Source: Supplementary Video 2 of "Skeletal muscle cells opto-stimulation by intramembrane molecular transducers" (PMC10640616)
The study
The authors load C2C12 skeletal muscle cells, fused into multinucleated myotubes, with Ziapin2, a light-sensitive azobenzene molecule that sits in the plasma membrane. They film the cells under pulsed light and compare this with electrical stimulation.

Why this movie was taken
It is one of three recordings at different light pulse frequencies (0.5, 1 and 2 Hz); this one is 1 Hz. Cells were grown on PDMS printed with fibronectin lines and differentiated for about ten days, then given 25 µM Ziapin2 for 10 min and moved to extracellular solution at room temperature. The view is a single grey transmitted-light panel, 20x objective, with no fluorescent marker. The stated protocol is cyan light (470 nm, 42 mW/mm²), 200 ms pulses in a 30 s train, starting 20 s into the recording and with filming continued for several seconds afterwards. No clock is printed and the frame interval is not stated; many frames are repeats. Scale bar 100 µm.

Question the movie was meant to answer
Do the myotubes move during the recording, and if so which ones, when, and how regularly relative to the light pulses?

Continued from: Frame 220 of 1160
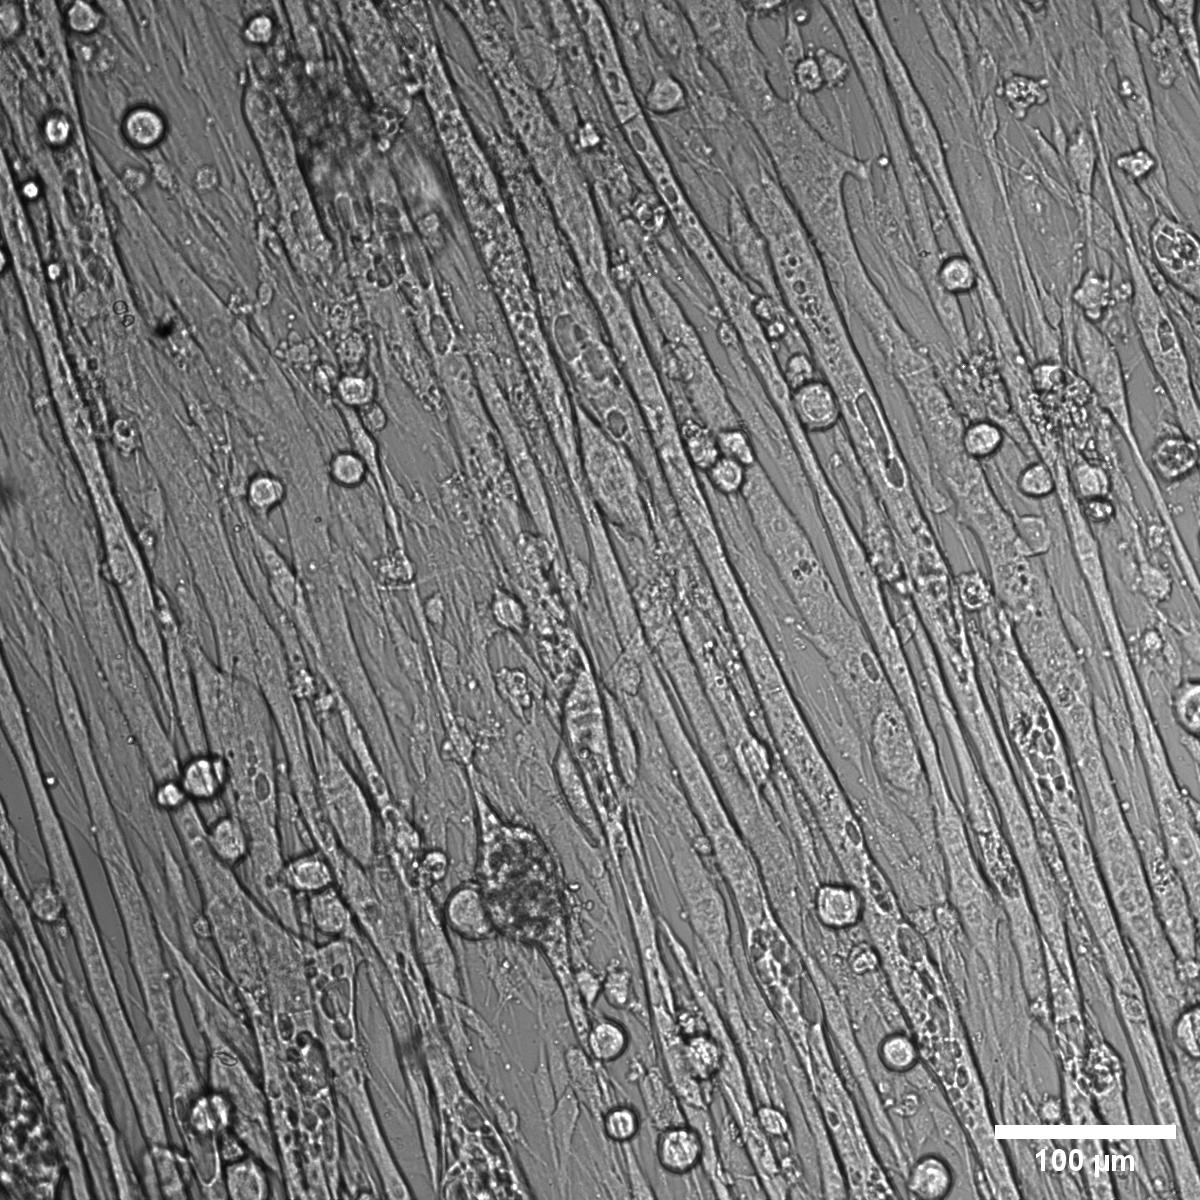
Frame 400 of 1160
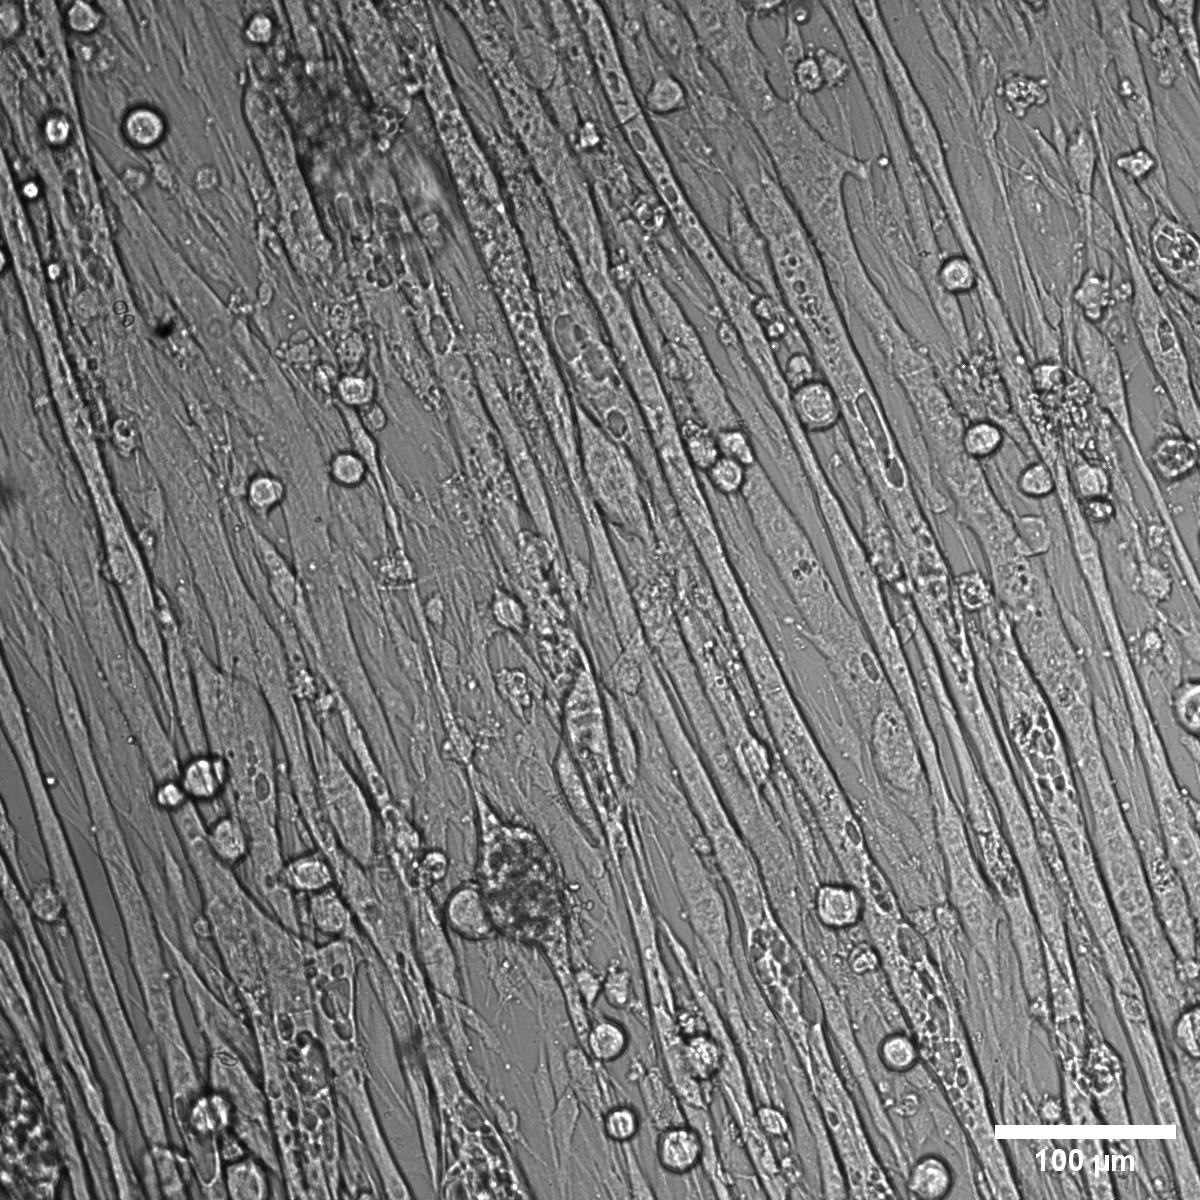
The myotubes are still in their resting state as the recording nears the stated light onset. Fibre lengths, the spacing between neighbours, the elongated vacuole-like compartment and the attached round cells match the earlier baseline. No followed fibre twitches anywhere in this interval, so spontaneous beating is absent from these fibres through the quiet period rather than merely missed between samples. Only the small lobed cells on the sheet keep slowly changing outline.

If the recording lasts about a minute, this is roughly 20 s in, so the first pulse should be imminent, and no brightening of the field has yet marked one. The stillness therefore should not be read as a failure of Ziapin2: until light isomerizes it there should be no voltage swing, and in cardiomyocytes the depolarization that triggers firing follows an initial hyperpolarization (PMC9984557).

The sheet has kept its resting shape and attachments, so rhythmic shortening would stand out clearly against it.

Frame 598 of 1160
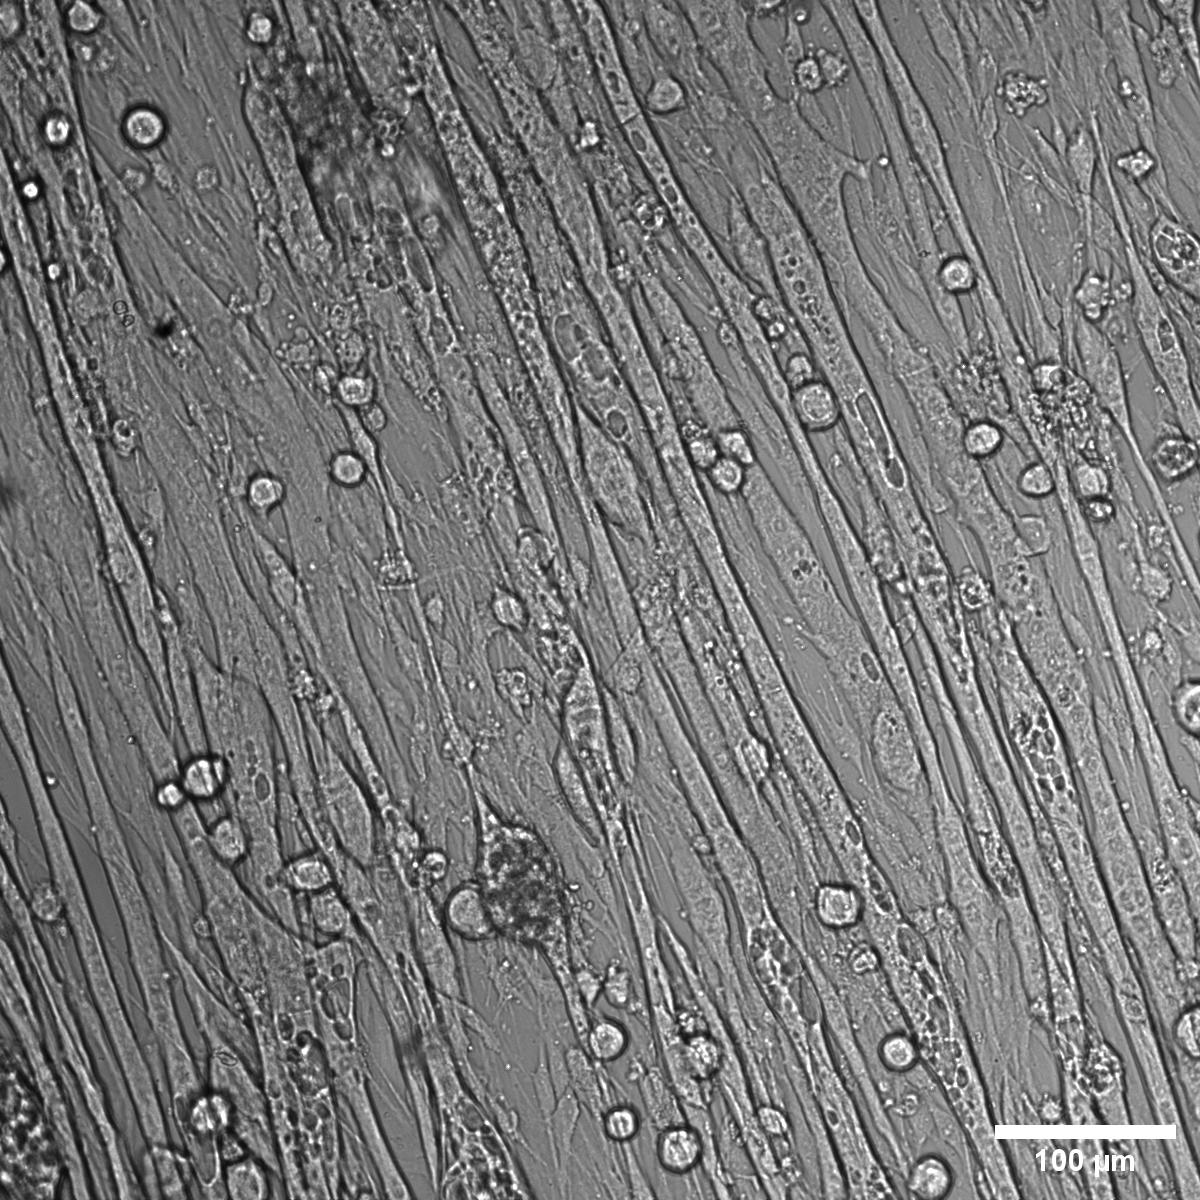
Two long myotubes, one running beneath the upper granular cluster and the vacuole-packed neighbour beside it, have begun to twitch with the light. The whole field, including still cells, brightens slightly for about 0.2 s at each beat, which is probably the cyan pulse reaching the camera. The first pulse comes near frame 402 and the first contraction by frame 405. Eleven pulses have arrived by frame 598, about 19 frames apart, each followed by a twitch.

The contents of each fibre are pulled toward a point along its length, up to about 3 µm from each side, so the fibre is shortening and not merely being carried. The fibre under the cluster moves first, about 0.1 s after light onset. Its neighbour follows about 0.15 s later, just after the pulse ends, and keeps that order from the first beat. At frame 598 the first fibre is contracted and the second is just starting. Depolarization, calcium release and cross-bridge cycling probably drive each twitch; the lag may reflect slower arrival at threshold. In cardiomyocytes Ziapin2 has been proposed to reopen stretch-activated channels when light ends (PMC11600573), a possible reason for the late response.

The fibres do not return fully between beats: the contents of the first rest closer together by nearly 2 µm over a stretch of about 190 µm. This suggests incomplete relaxation or slow slippage of its attachments. Distant fibres and the three clustered round cells do not respond.

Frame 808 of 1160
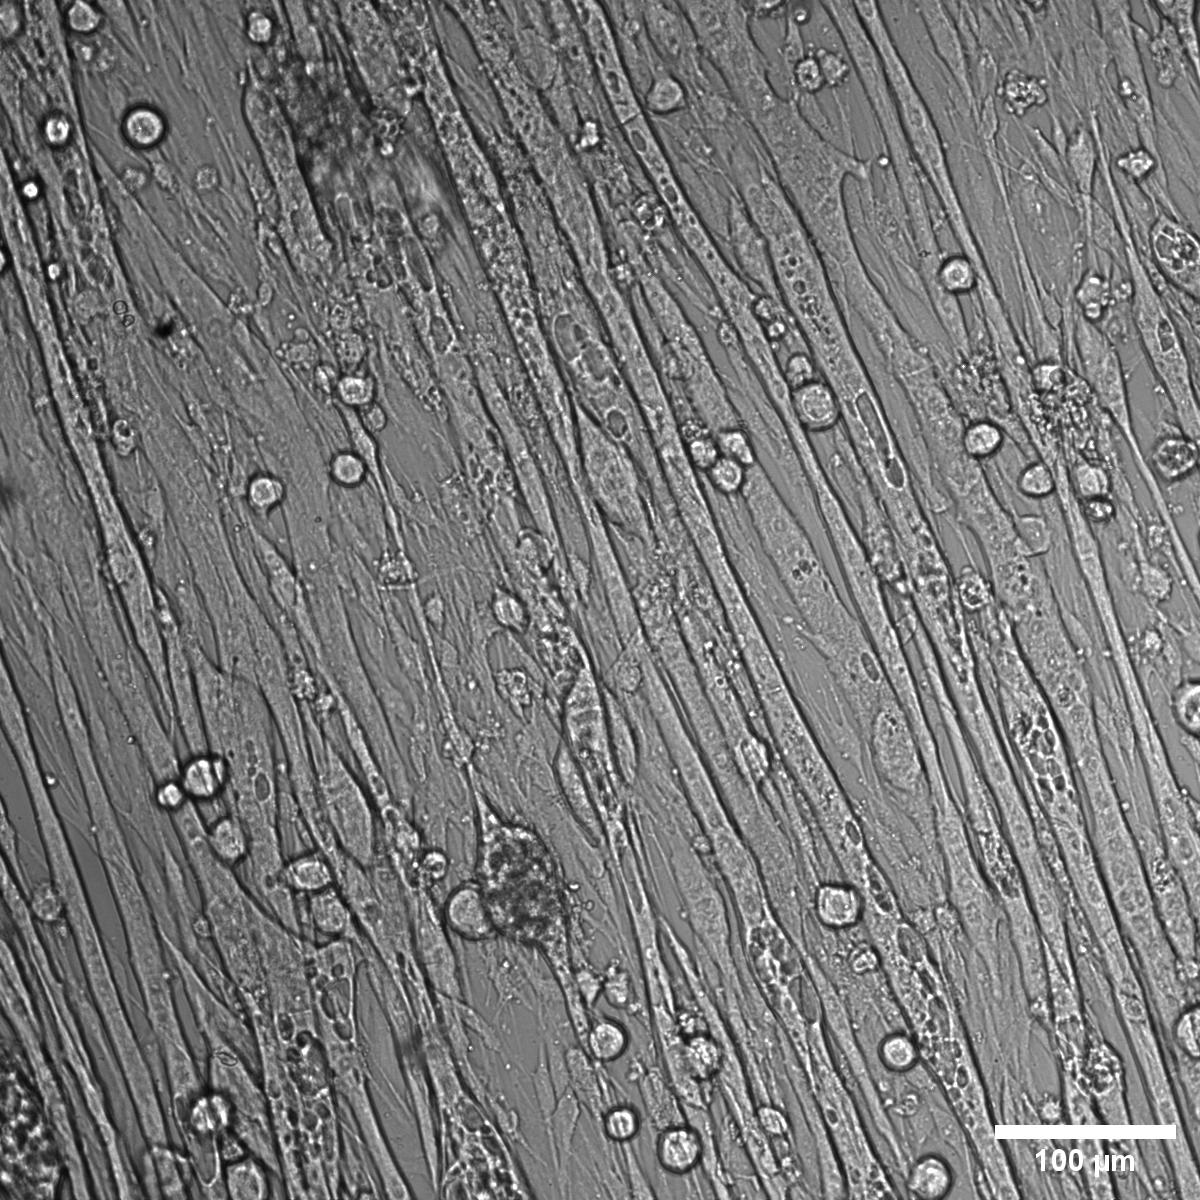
The same two myotubes have kept cycling between contraction and relaxation, one twitch of each for every light pulse, with eleven more pulses up to frame 808. Field-wide brightenings mark these pulses about 19 frames apart, so the rhythm can be compared with the light directly and is locked to it. At frame 808 the pulse is still on or just ending: the fibre beneath the upper granular cluster is strongly contracted, while its vacuole-packed neighbour is only about to move.

Each fibre pulls briefly and rests for most of the cycle, which fits separate twitches, with SERCA probably clearing calcium and elastic elements re-extending the fibre. Fused, tetanus-like shortening would not let it recover so far. Recovery is nevertheless incomplete. The resting contents of the first fibre have crept about 0.5 µm closer since frame 598, to about 2.3 µm over a stretch of roughly 190 µm, or about 1%. The creep is slowing. Residual calcium and lingering cross-bridges could hold this tension; gradual slip of adhesions or of the soft substrate could look the same.

Twitch size holds steady on top of this. Distant fibres stay still, so the response remains confined to these fibres and the strands they tow.

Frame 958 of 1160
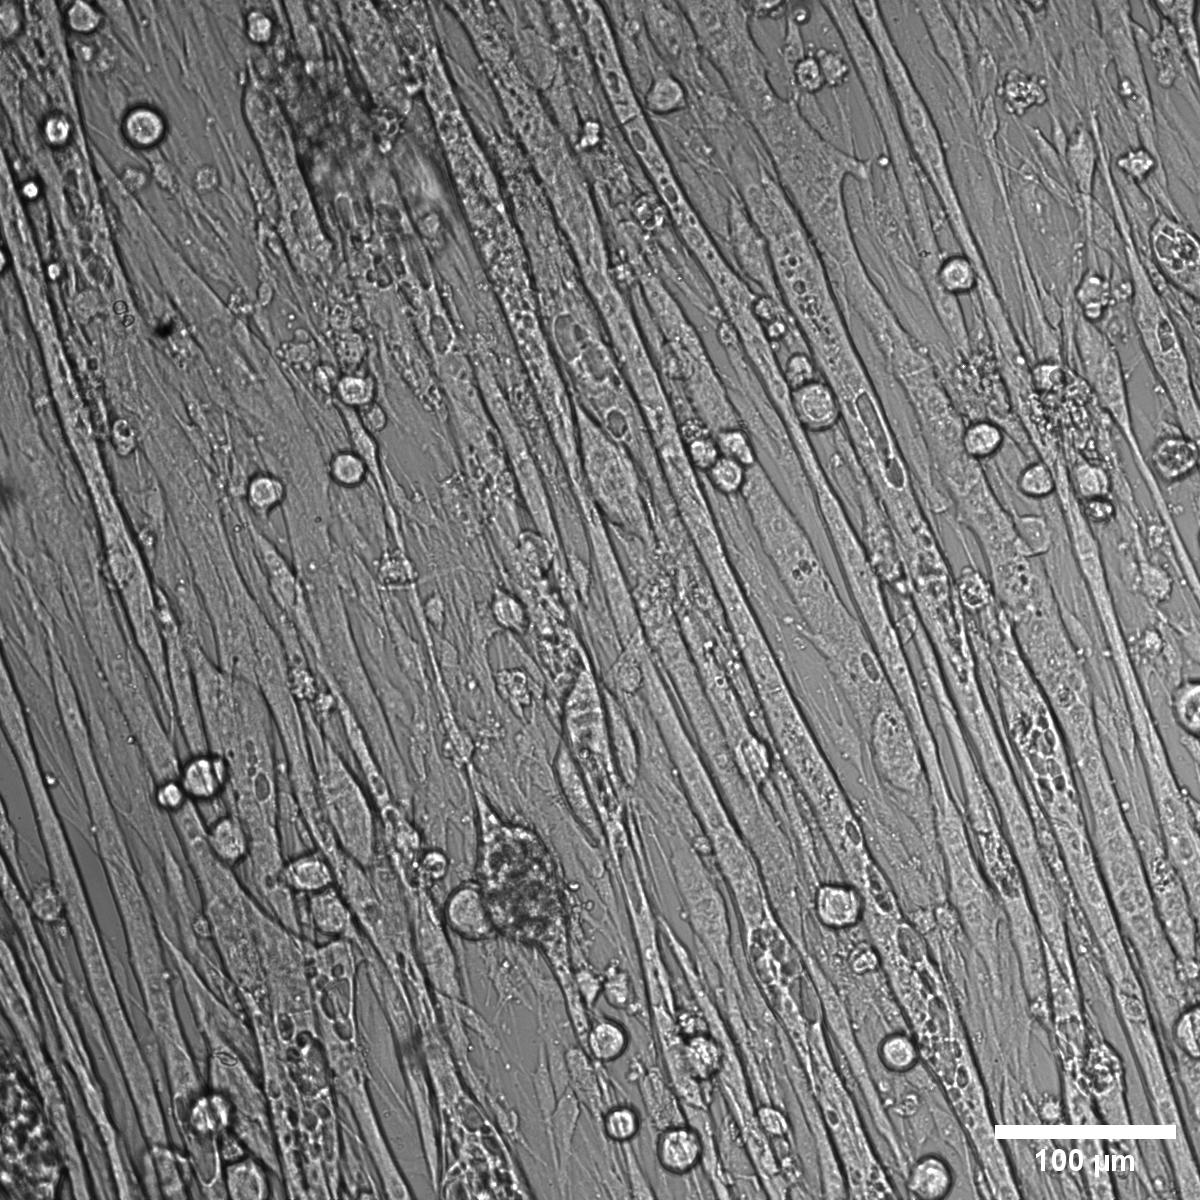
The two active myotubes are still twitching once for every light pulse, with seven more complete beats after the one under way at frame 808. Each fibre is back to most of its length within about a quarter to a third of a second of starting to shorten, then holds nearly still. The vacuole-packed neighbour still runs about 0.15 s behind the fibre beneath the granular cluster. The prompt release suggests that calcium is cleared quickly, presumably by SERCA, so beats do not fuse.

The strength of the twitch is well preserved, so membrane excitability, calcium release and ATP supply have kept up. The resting length is not fully preserved: the first fibre rests about 2.4 µm shortened over roughly 190 µm, only slightly more than at frame 808, so this creep has almost levelled off.

At frame 958 another pulse has just brightened the field while both fibres remain at rest, showing the delay between photoisomerization and movement. The three clustered round cells and distant fibres still do not move, so recruitment has not spread. If the recording lasts about a minute, this is near 50 s, close to the stated end of the train.

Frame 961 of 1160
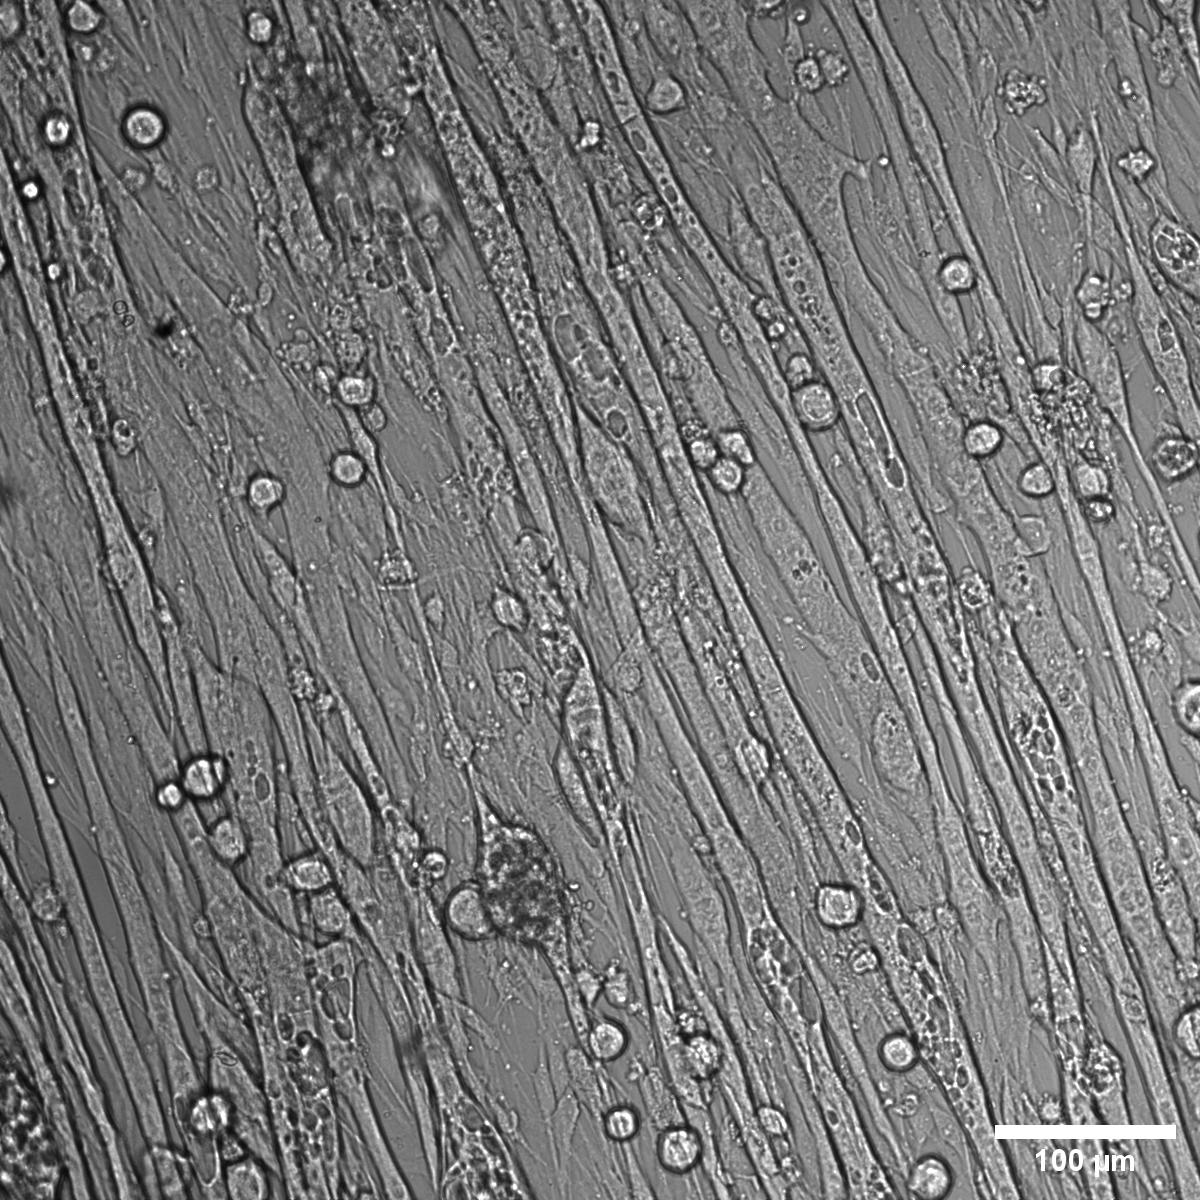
The myotube beneath the upper granular cluster is starting another contraction in response to the pulse that brightened the field at the end of the previous interval. It is still at rest at frame 958; by frame 959 its contents are moving along its axis, and by 961 it is near full shortening. The material on either side converges on a point below the cluster, and the cluster's edge deforms with it. The delay from light onset is about 0.1 s and the rise takes about another 0.1 s, so calcium release and cross-bridge attachment spread quickly through this fibre.

The vacuole-packed neighbour has not yet moved at frame 961, in keeping with its later response on earlier beats. The two fibres therefore do not contract as one electrically coupled unit; each probably reaches threshold on its own schedule, although slower calcium release in the second could also delay it.

This beat falls on the same spacing of about 19 frames as the earlier ones and again follows a pulse, so its timing is set by the light rather than by a free-running beat. The three clustered round cells and distant fibres stay put.

